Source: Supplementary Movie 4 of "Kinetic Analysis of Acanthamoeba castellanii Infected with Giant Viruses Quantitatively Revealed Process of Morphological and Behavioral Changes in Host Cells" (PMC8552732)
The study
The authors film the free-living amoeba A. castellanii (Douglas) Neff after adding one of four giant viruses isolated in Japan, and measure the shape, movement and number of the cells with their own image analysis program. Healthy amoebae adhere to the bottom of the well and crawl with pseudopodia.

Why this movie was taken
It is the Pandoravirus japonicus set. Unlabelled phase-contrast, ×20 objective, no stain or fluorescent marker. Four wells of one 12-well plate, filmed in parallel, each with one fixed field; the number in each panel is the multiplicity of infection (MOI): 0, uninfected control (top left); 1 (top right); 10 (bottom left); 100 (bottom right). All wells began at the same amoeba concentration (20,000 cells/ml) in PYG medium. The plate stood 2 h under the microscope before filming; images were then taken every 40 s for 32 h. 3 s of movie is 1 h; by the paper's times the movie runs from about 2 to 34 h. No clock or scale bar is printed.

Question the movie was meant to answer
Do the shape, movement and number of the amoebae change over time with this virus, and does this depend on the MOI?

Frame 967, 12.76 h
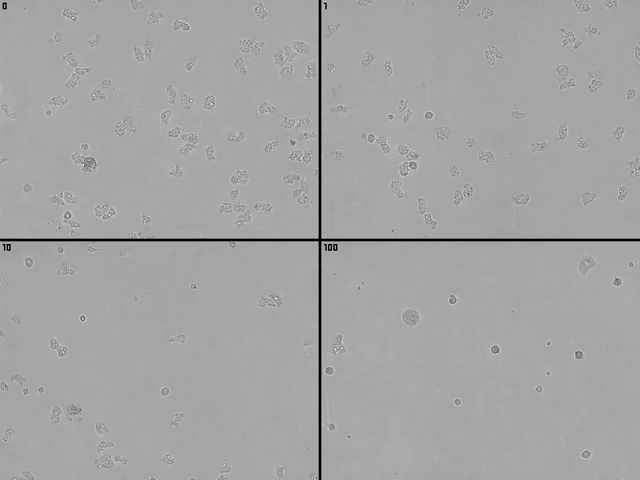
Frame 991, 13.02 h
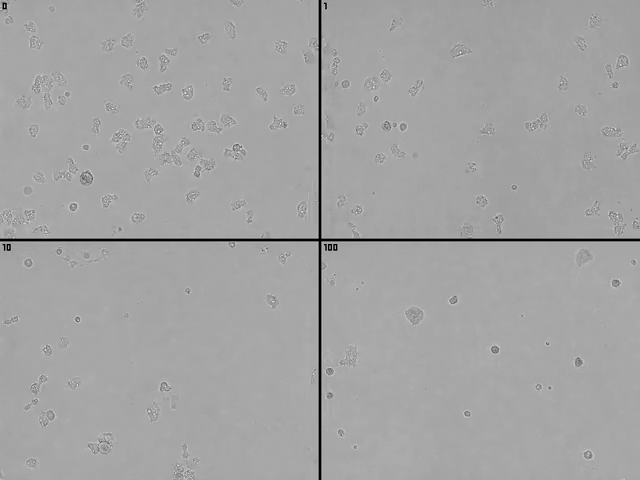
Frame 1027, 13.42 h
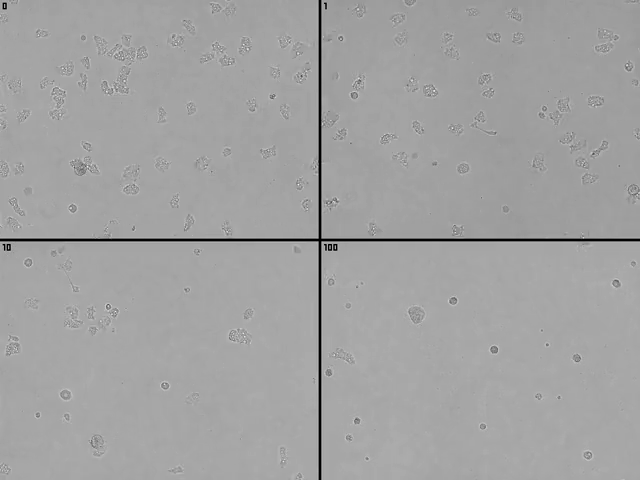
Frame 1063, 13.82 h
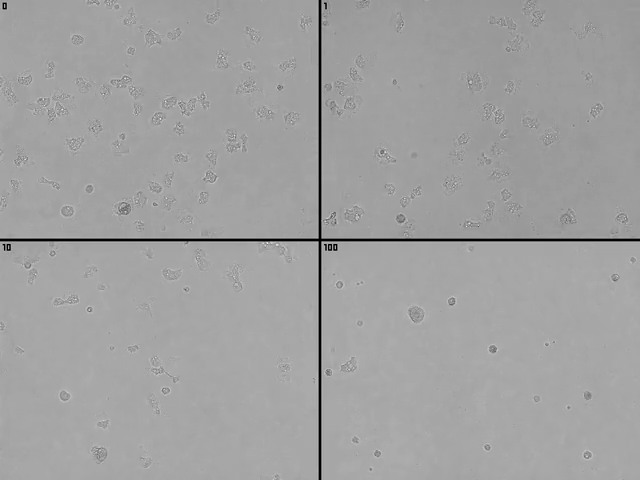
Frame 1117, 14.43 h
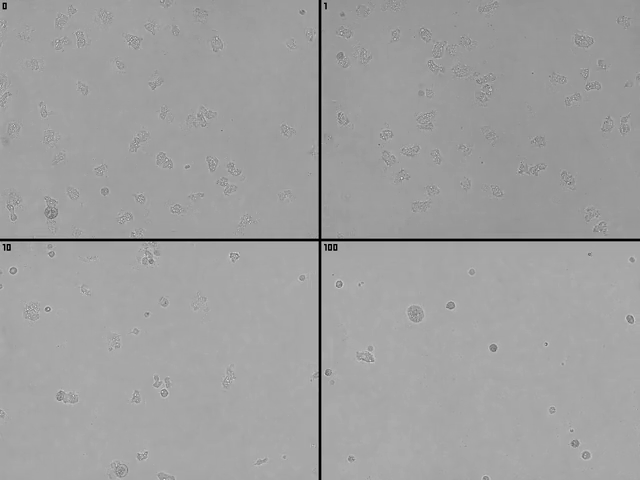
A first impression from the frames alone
Traction fails about ten hours before cortical contraction, and the two largest cells hold out longest. Seen: most MOI 100 amoebae are round and no longer crawling by about 12.8 h. The giant and the ragged cell keep lobing, bending, pinching and recompacting almost in place until about 22-25 h, when they become smooth circles and only hold position or slide. The giant also changes from a broad pale disc (11-16 h) to a smaller, darker body (from about 18 h). Known: crawling needs protrusion, contraction and a grip that transmits force. Inference: infection may uncouple adhesion from actomyosin before it shuts actomyosin down. The delay in the largest cells could mean a higher cytoplasm-to-virus ratio, several nuclei to disable, or later infection. Only two cells support the order.

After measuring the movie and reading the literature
Infected amoebae stop crawling but stay put
In the well with most virus, two very large amoebae stop crawling at about 12 to 15 hours and then slowly change shape on the spot for hours while loose neighbours drift past, so losing hold of the plate is not a good explanation for why they stopped.

What the finding saw is partly there; its explanation is not supported, and its size claim failed the one test I could run. In the MOI 100 well two very large amoebae stay in place and change shape after they stop crawling. The giant stops by about 12.5 h and passes from a broad disc through notched, waisted and teardrop forms to a darker oval. The ragged cell crawls until 14.7 h, refolds in place, is round by 22.1 h, and slides away from about 24-25 h. Their one-hour shape change exceeds that of anchored round cells, though only slightly for the giant at 13-15 h.

Traction was not measured and cannot be. What can be measured goes against a ten-hour gap: in the ragged cell, fast outline change and displacement fall together between 12 and 15 h. Cells 682 and 704 also stop within about 45 minutes of rounding, but cell 743 moved for 1.8 h after it went round.

Nor does grip seem to go first in these cells. The giant never moved more than 5 px in 30 minutes in 127 windows, and the ragged cell did so in 4%, while 21 of 27 and 18 of 24 round bodies present drifted. Four of four cells followed from crawling to rounding then stayed put for about two hours or more; three later slid. Five other tracks showed no hold, two of them possibly edge effects, so this is not a rule. Active adhesion and passive sticking cannot be told apart.

Size did not predict delay: rho -0.26, p = 0.43, 11 bodies. A third large body at the edge rounds late and one medusavirus cell behaves similarly, but the uninfected well gave no usable comparison.

Fig 1 of the paper appears to show this giant with particles beside it at 12.5 h, as small particles in that well begin to surge (Fig 6). Releasing cells are said to shrink, so virus release may explain part of the later change. My own speck count did not show the plume.

The order of immobility before rounding is already in print: in the source for groups of cells, and in PMC11285858 for Tupanvirus and M4. What remains is anchorage in a handful of cells, a modest case of a known effect. Interference reflection with an F-actin label would test whether it is active.

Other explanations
1. Adhesion uncoupled before actomyosin (the reader's reading): about 10%. For: hours of slow deformation without travel, and five tracks that drift once round. Against: joint shutdown and anchorage against drift in 2 of 2 named cells. Weak traction with passive sticking is not excluded.
2. Volume loss by virus release adds to the giant's shrinkage: about 45% (overlaps with the best explanation). For: Fig 1 bottom right appears to be this giant at frame 946 with particles beside it; Fig 6 small particles at MOI 100 climb steeply from about 12 h; the text says releasing cells shrink. Against: my speck density near the giant did not exceed background at 12.5 h (1.36 v 1.39 per thousand) and shrinkage comes later.
3. Large cells delayed by volume per virus: about 20%, lowered. For: the giant, the ragged cell and an edge-clipped large body are late. Against: rho -0.26, p = 0.43, n = 11, and the giant appears to be releasing virus by 12.5 h.
4. Later infection or multinucleation: cannot tell; later infection fits the giant poorly.
5. Artefact: rejected for both named cells until about 25 h. True for track 773 (debris) and for giant values after 26 h (merges).

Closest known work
PMC11285858 (opened, a check, passages): time-lapse of A. castellanii with APMV, Tupanvirus and M4 at MOI 1 and 10. Same: order of motility loss, area loss, rounding and lysis; Tupanvirus and M4 cells first become immobile and only then finish rounding; its introduction lists loss of adhesion/decrease in motility as one step. Differs: no pandoravirus, no test of anchorage against drift found in the passages read, no cell-size question.
PMC8552732 (source, opened): population order, shrinkage and virus release for these very wells; averages only.
PMC5686157 (abstract only, not opened): MCMV M25 and cell rounding, a distant parallel.
Left as new: only the anchorage of a few cells while they deform and after they round, n = 2 and n = 4.

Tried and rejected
- Small cell 773 as a counterexample to the size rule: debris.
- Speck count for a virus plume: not above background.
- Census of in-place deformation across wells: contaminated by debris and merges, loses fast crawlers; first run gave no output, rerun; by-size table was cut off and is not used.
- Size v rounding time: no relation; that call ended in an error after printing these results, and its last comparison was rerun in a check.
- Drift as a fixed direction: usually toward the bottom of the panel but not in every bin (at 20-22 h mainly sideways), so displacement size was used instead.

